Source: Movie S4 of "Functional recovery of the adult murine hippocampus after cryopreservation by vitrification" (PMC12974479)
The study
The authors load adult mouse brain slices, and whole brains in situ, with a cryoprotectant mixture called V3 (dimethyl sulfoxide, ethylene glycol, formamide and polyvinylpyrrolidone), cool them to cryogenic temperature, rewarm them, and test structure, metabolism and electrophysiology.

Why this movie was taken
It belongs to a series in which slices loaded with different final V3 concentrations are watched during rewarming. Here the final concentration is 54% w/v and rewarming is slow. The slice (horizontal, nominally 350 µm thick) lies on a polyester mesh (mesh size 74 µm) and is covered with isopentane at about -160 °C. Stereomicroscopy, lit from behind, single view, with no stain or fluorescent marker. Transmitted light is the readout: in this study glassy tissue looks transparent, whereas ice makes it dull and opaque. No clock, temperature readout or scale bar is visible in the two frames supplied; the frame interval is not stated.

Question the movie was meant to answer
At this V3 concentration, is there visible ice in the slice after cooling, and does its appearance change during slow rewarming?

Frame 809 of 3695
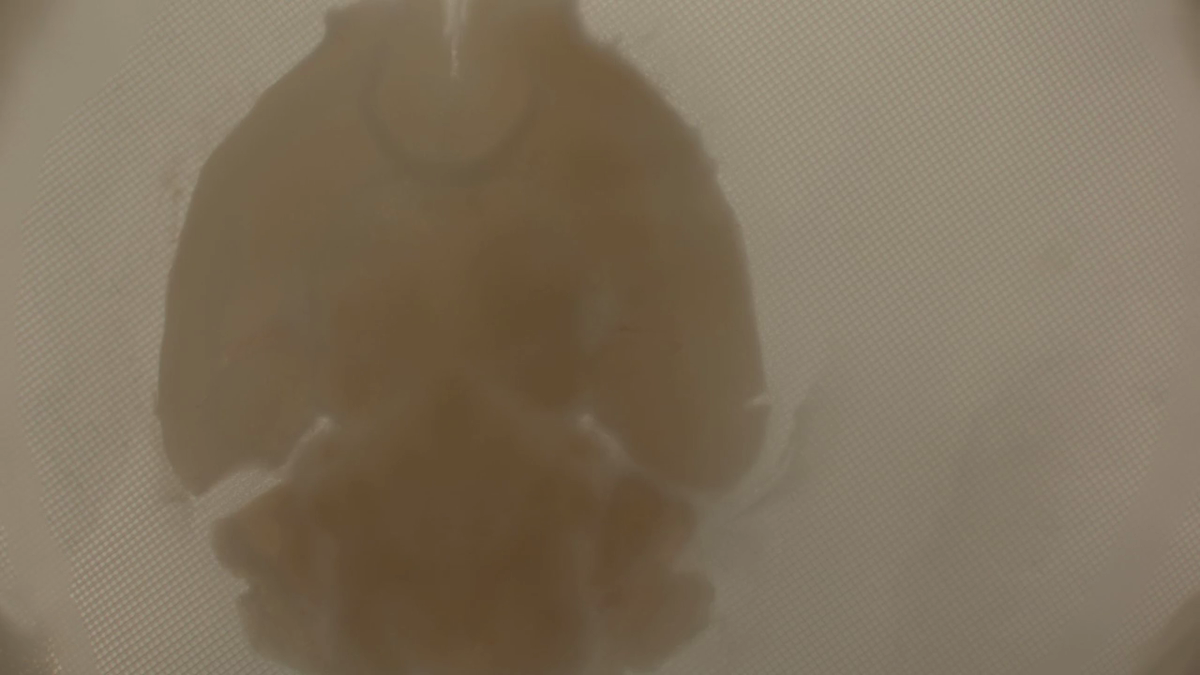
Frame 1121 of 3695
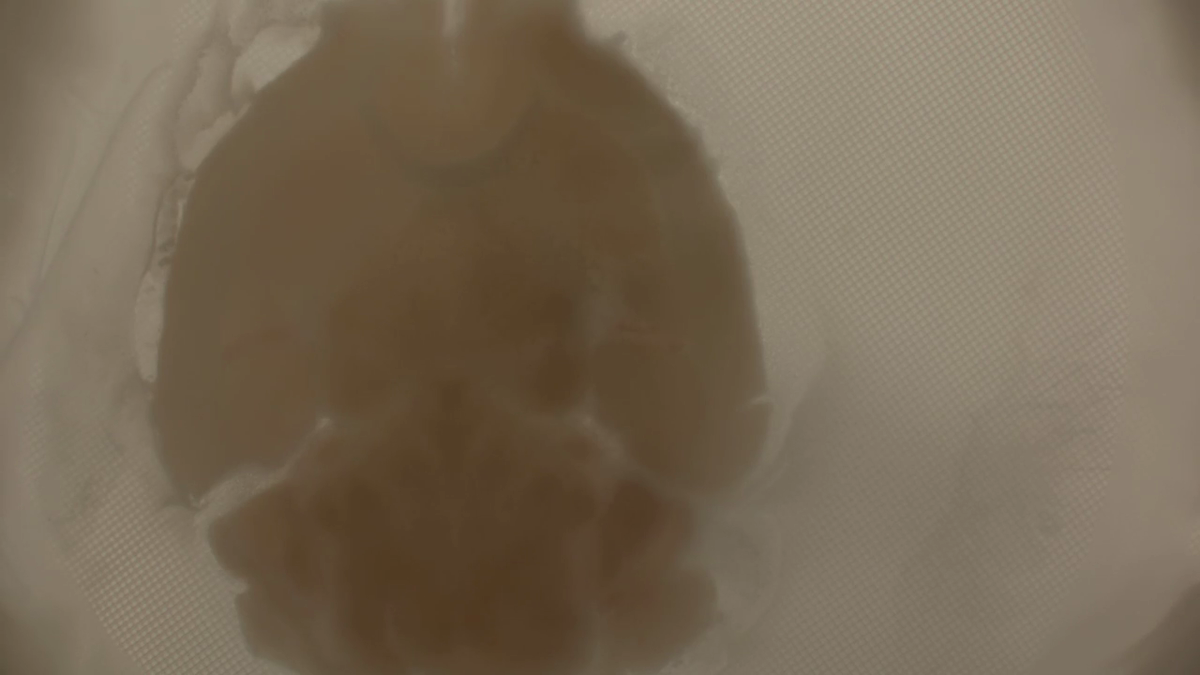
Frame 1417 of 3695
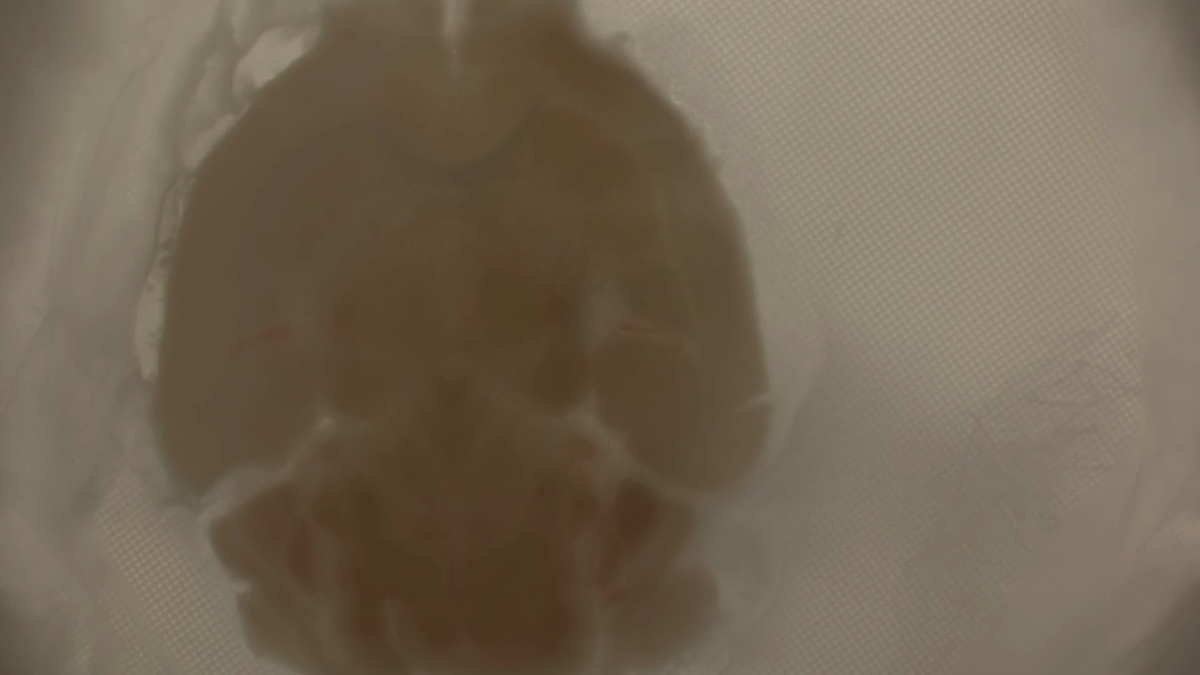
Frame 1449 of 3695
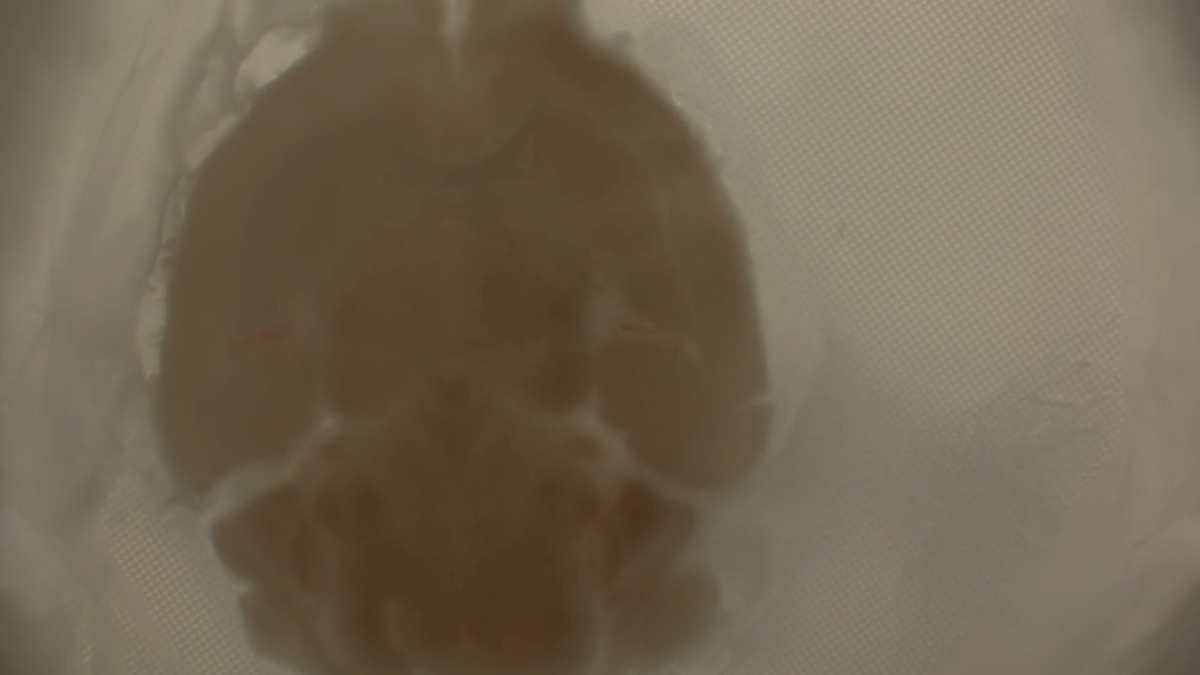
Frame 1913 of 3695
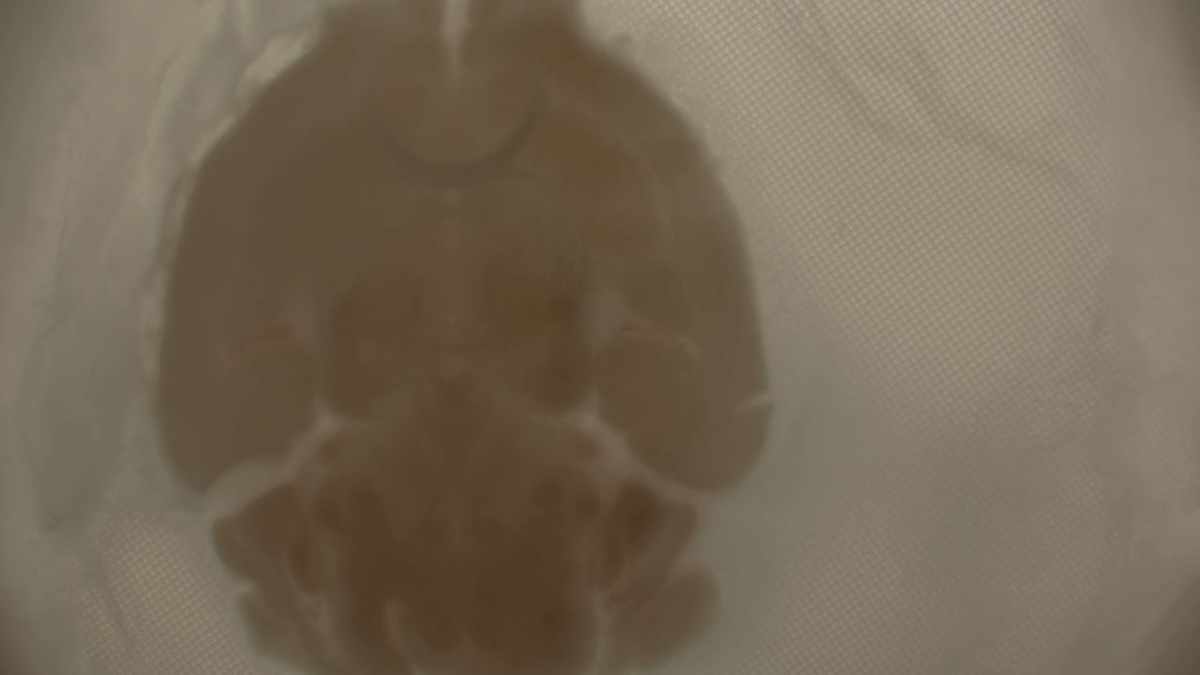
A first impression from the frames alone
Tissue-free cloud appears later and clears earlier than the tissue, possibly because the slice holds less V3 than the solution around it. Seen: a zone where the mesh is hidden becomes evident on the open side by about 738, spreads inward to about 1265, persists to about 2289, and is gone by about 2635. The cloudy layer beside the smooth cortex becomes obvious from about 843-949 and has mostly cleared by 2846. The tissue starts to dull near 450 and reaches its plateau only near 3340. Inference: if the cloud is frozen residual V3, a narrower interval between devitrification and melting is expected for a more concentrated solution. The slice would then be less than fully equilibrated with 54% V3, or diluted by water bound in tissue. Films also differ in thickness and temperature, so this is suggestive only.

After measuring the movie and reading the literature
Cloud beside slice: a poor loading gauge
The mesh beside this warming brain slice clouds over and finishes clearing before the tissue, but the same kind of cloud comes and goes beside a slice that barely freezes, and the liquid film was probably enriched by a final 65% dip, so the timing does not show that the slice was under-loaded; what the cloud is was not tested.

The needed tests cannot be run: nobody recorded the temperature, thickness or composition of the film around this slice, and no movie shows a dry mesh. The cause of the cloud is therefore untested. What can be judged is whether its timing shows an under-loaded slice. It does not.

As the slice loaded with 54% V3 warms, the tissue darkens and clears, and the mesh beside it clouds. The cloud is real: 6% of tissue-free blocks are largely hidden at frame 358, 56% at 1471 and 4% at 2857. The order is only partly as reported. Onsets overlap (tissue leads by a median of 91 frames, with wide spread), half-clearing nearly coincides (2584 and 2612), but tissue finishes later in 98% of 120 neighbouring pairs. One same-read-out comparison reverses half-clearing on the left.

Elsewhere the cloud recurs in 4 of 4 other partly loaded slices, but the order is weaker: tissue finishes later in 68% of pairs at 53% V3 and 60% at 55%, and at 56% both end about together. The 65% movie has no cloud but begins too late to serve as a control.

Two facts undo the inference. First, the 59% movie: in an undisturbed stretch hidden mesh rises from 16% to 65% of 666 blocks and returns to 0%, without a matching dip and recovery in mean tissue brightness. In the paper's own panels of that slice the mesh is clear at -10 °C and patchy grey at -160 °C, although a 59% droplet cools to clear glass. Cloud can thus appear where the V3 should be glassy. Second, slices at 45, 55 and 59% were held two hours at target, then dipped in 65% V3. If this slice was too, as is likely, a richer film is built in.

Optics add uncertainty. Mesh beside the left cortex vanishes without darkening, and slice edges later blur and resharpen. Against blur alone, that edge was still sharp when the mesh first went, and the left cloud later truly darkens. Against simple heating from the rim, the right-hand edges clear last. Against frost, ice should outlast the tissue unless V3 dissolves it.

I put 0.85 on preparation and imaging: frost 0.35, enriched film 0.30, blur 0.20. Under-loading gets 0.05. That loaded tissue holds less cryoprotectant at its centre is already in print. The cloud is pictured but undiscussed in Fig. S3. What remains is a caution: mesh clarity in these movies does not gauge slice loading.

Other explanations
1. Frost or moisture ice, 0.35. For: cloud present at -160 °C beside a 59% slice; branching strands in S3 and S5 and in Fig. S2. Against: free ice should last to 0 °C, later than tissue, unless liquid V3 dissolves it (inference). 
2. Frozen residual V3 film, richer than the slice because of the dip, 0.30. For: finishes clearing first in S4. Against: a film of 59% or more should stay glassy in cooling, and 65% in slow rewarming; dilution is assumed. 
3. Optical blur, 0.20. For: mesh lost without darkening, edge blur later. Against: edge sharp when adjacent mesh was already lost, real darkening at left. 
4. Film and tissue equal in V3, film only thinner or warmed differently, 0.10. Cannot be separated. 
5. Slice under-equilibrated with 54% V3 or diluted by bound water, 0.05. For: order in S4. Against: 2 h incubation compared with three 5-min steps in the standard protocol, and a film probably not 54%.

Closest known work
PMC12974479 (source, opened): same movies, tissue clouding, the 65% dip; the cloud is pictured but not discussed. 
PMC6208886 (opened, passages), nearest for the proposed idea: loaded tissue will always hold less CPA in its centre, so needs faster warming to avoid crystallisation. Same principle; arteries with other CPAs, no comparison with an adjoining film. 
PMC12821208 (opened, passages): liver slices on cryomesh judged by transparency; no film comparison found. 
PMC7498039, PMC12474906, PMC8624012: seen in search listings only. 
Left as new: only a methodological caution, that the mesh cloud in these movies does not report slice loading.

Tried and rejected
An earlier draft used S12 as a negative control; a check shows it starts too late, so it is dropped. It also used S7 hidden-block figures from before frame 1180, which include handling and refocusing; replaced by the undisturbed stretch. Rim-inward heating as explanation of clearing: contradicted by edges clearing last on the right. Automatic S7 tissue times rejected because of drift. Failed or empty calls: 8, 14, 32. S1 and S2 not analysed. Literature searches found no film-versus-tissue comparison, weak evidence of absence.

